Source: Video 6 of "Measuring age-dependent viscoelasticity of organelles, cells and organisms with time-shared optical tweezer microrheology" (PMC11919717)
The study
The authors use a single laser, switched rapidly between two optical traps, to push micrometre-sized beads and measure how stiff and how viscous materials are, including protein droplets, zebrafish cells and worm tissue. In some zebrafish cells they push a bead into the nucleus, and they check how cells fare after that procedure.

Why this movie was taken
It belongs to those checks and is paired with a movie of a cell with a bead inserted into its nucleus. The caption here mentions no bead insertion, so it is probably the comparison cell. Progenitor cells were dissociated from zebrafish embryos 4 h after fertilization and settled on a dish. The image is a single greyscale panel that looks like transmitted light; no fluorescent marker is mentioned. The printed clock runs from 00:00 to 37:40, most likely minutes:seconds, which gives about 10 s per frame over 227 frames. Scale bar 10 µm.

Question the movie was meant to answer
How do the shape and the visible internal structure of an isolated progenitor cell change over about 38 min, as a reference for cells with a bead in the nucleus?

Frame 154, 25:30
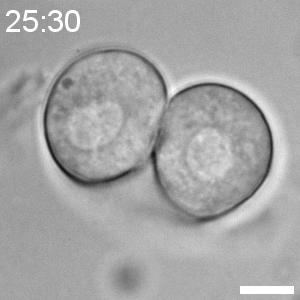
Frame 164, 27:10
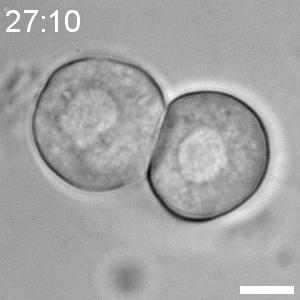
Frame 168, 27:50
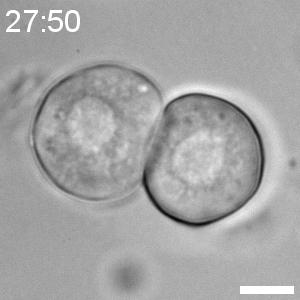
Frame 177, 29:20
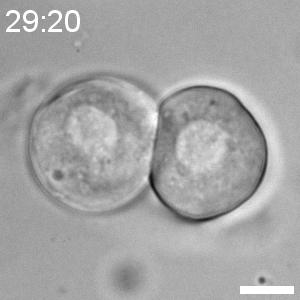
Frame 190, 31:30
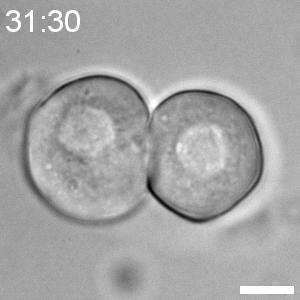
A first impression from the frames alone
One daughter seems to twist about the contact: its nucleus and cortical inclusion sweep in opposite angular directions. Seen: about its own centre, the inclusion goes from the upper-left (25:30) to the lower-left (29:00) and then nearly the bottom (31:10-32:30), more than 100 degrees anticlockwise. The nucleus goes the other way, from lower-left of centre (25:30) through upper-left (27:10) to the top (29:00). The line between cell centres turns only about 15 degrees from 25:30 to 31:30, and a dark granule in the sister shifts only modestly (27:10-30:00). Rigid rotation in the image plane cannot move two parts of one cell in opposite senses. Inference: the cell may roll about an axis close to the old division axis, with nucleus and inclusion at different depths, which would be torsion relative to its sister across the contact or bridge. Cytoplasmic or cortical flow around a displaced nucleus is the alternative. The notes use 'rolling' but do not separate these. Chiral cortical flows and counter-rotation of daughter halves are known in other embryos. One cell cannot show a consistent handedness.

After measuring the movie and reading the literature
One daughter's contents turn in-plane; no torsion shown
After one fish embryo cell divided, the contents of one of its two daughters, probably including the nucleus, turned about 100 degrees in the image plane while the sister showed no net turn over the same period, and the reported opposite sweep of nucleus and inclusion comes from the choice of reference point.

What counts against the wider reading comes first. A sustained turn is seen in 1 of 4 daughters in 2 pairs. It does not repeat in Video 7, where neither daughter turns consistently and the upper one drifts clockwise. No travelling bleb shows in the rim kymographs, so the cause is untested. Surface and depth motion cannot be tested in a single-plane movie without a surface marker.

The first reader saw an inclusion and a nucleus sweep in opposite directions and inferred a twist about the old division axis. The inclusion does travel anticlockwise, about 167 degrees around the cell centre in frames 149-201. It is out of sight in frames 159-167, and its rate differs before and after (5.0 and 3.2 degrees per frame), but angle, radius and contrast fit one object. The turn does not rest on it: many parallel tracks run through that daughter, and texture correlation gives about +100 degrees of cytoplasmic turning in frames 154-202, with all four sectors agreeing.

The opposite sweep of the nucleus is a reference-point effect. The nucleus passes within 5 px of the outline centroid, where a small shift makes a large angle. In the dish frame it ends about 10 px from its start, while the centroid moves 36 px. Its texture turns anticlockwise too, by 63-72 degrees, with a bootstrap interval of +28 to +114 at lag 1. This is the weaker result: p is 0.057 at lag 3, and the mother's nucleus, as a null, drifts -22 to -33 degrees under a wider centre search, although +4 under the first.

A rigid roll about the division axis would fix the inclusion's position along that axis. It changes by about 10 um, and opposite sectors turn in the same sense, so torsion is not the main motion. The inclusion's change from dark to bright at frame 196 shows some depth change. The sister has no net turn up to frame 202, then turns about 50 degrees clockwise. Gear-like rolling remains possible.

A candidate cause is the restless cortex of these cells. The source paper mentions cytoplasmic motion from 'circus bleb movements' and shows blebbing progenitors; PMC2994655 describes blebs propagating around isolated zebrafish progenitors. Worm counter-rotation differs in axis and timing. The paper uses this movie to show that division completes and does not report the turn. What is left as new is one measured turn in one daughter, which is of modest interest until more pairs with a membrane mark and z-stacks are filmed.

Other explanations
1) Torsion or roll about the old division axis (first reader). FOR: dark-to-bright change of the inclusion; the sisters do turn relative to each other. AGAINST: axial coordinate not constant; left and right sectors turn in the same angular sense. No z data, so a minor component stays possible. ~5% as main motion.
2) Whole daughter, surface included, rolls in-plane on its sister like a gear. FOR: sister turns ~-50 deg in 200-227; left outline moves down. AGAINST: sister has no net turn during the main phase 154-202. No surface mark. ~25%.
3) Two inclusions joined across the gap. FOR: unseen 159-167, other dark bodies nearby, rates 5.0 vs 3.2 deg/frame. AGAINST: angle, radius and contrast fit. ~15%; the bulk texture turn does not depend on it.
4) Cytoplasm circulates round a nucleus that turns less or not at all. FOR: nuclear turn 63-72 vs cytoplasm 102-108; mother null drifts by tens of degrees. AGAINST: bootstrap interval excludes zero. ~20%.
5) Stage or focus artefact. AGAINST: debris stable, sister in same frames differs. <3%.

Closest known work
Nearest opened: PMC2994655: isolated zebrafish prechordal plate cells on non-adhesive substrate, some blebs propagate around the circumference ('circus movements'). Same: isolated zebrafish progenitors and a possible driver. Differs: the passage reports bleb travel, not turning of cytoplasm and nucleus after division. Left as new: only a measured turn in one daughter of one pair.
PMC11919717 (source, opened): names cytoplasmic motion from circus blebs; no rotation measured.
PMC7394549 (opened): C. elegans AB-lineage halves counter-rotate with consistent handedness; cortical flow during cytokinesis. Here the turn is about the image normal, after cytokinesis, handedness untestable.
PMC4328143 (opened): retrograde cortical flow in zebrafish stable-bleb cells; no cell rotation in passages read.
PMC4518317 (opened): no match for rotation or circus terms.
PMC4269833 (abstract only): chiral torque in the C. elegans zygote.

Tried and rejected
Roll about the pair axis (axial coordinate, sector signs). Opposite nuclear sweep (reference-point effect). Stage drift. Travelling bleb in rim intensity and outline kymographs: none found, which counts against the circus driver; no positive control for that measurement was run. Repeat in Video 7: not found; hand-seeded centres, low power. Sister as gear partner in 154-202: no net turn. Full 3D rigid fit not attempted: one focal plane, too few continuous marks.

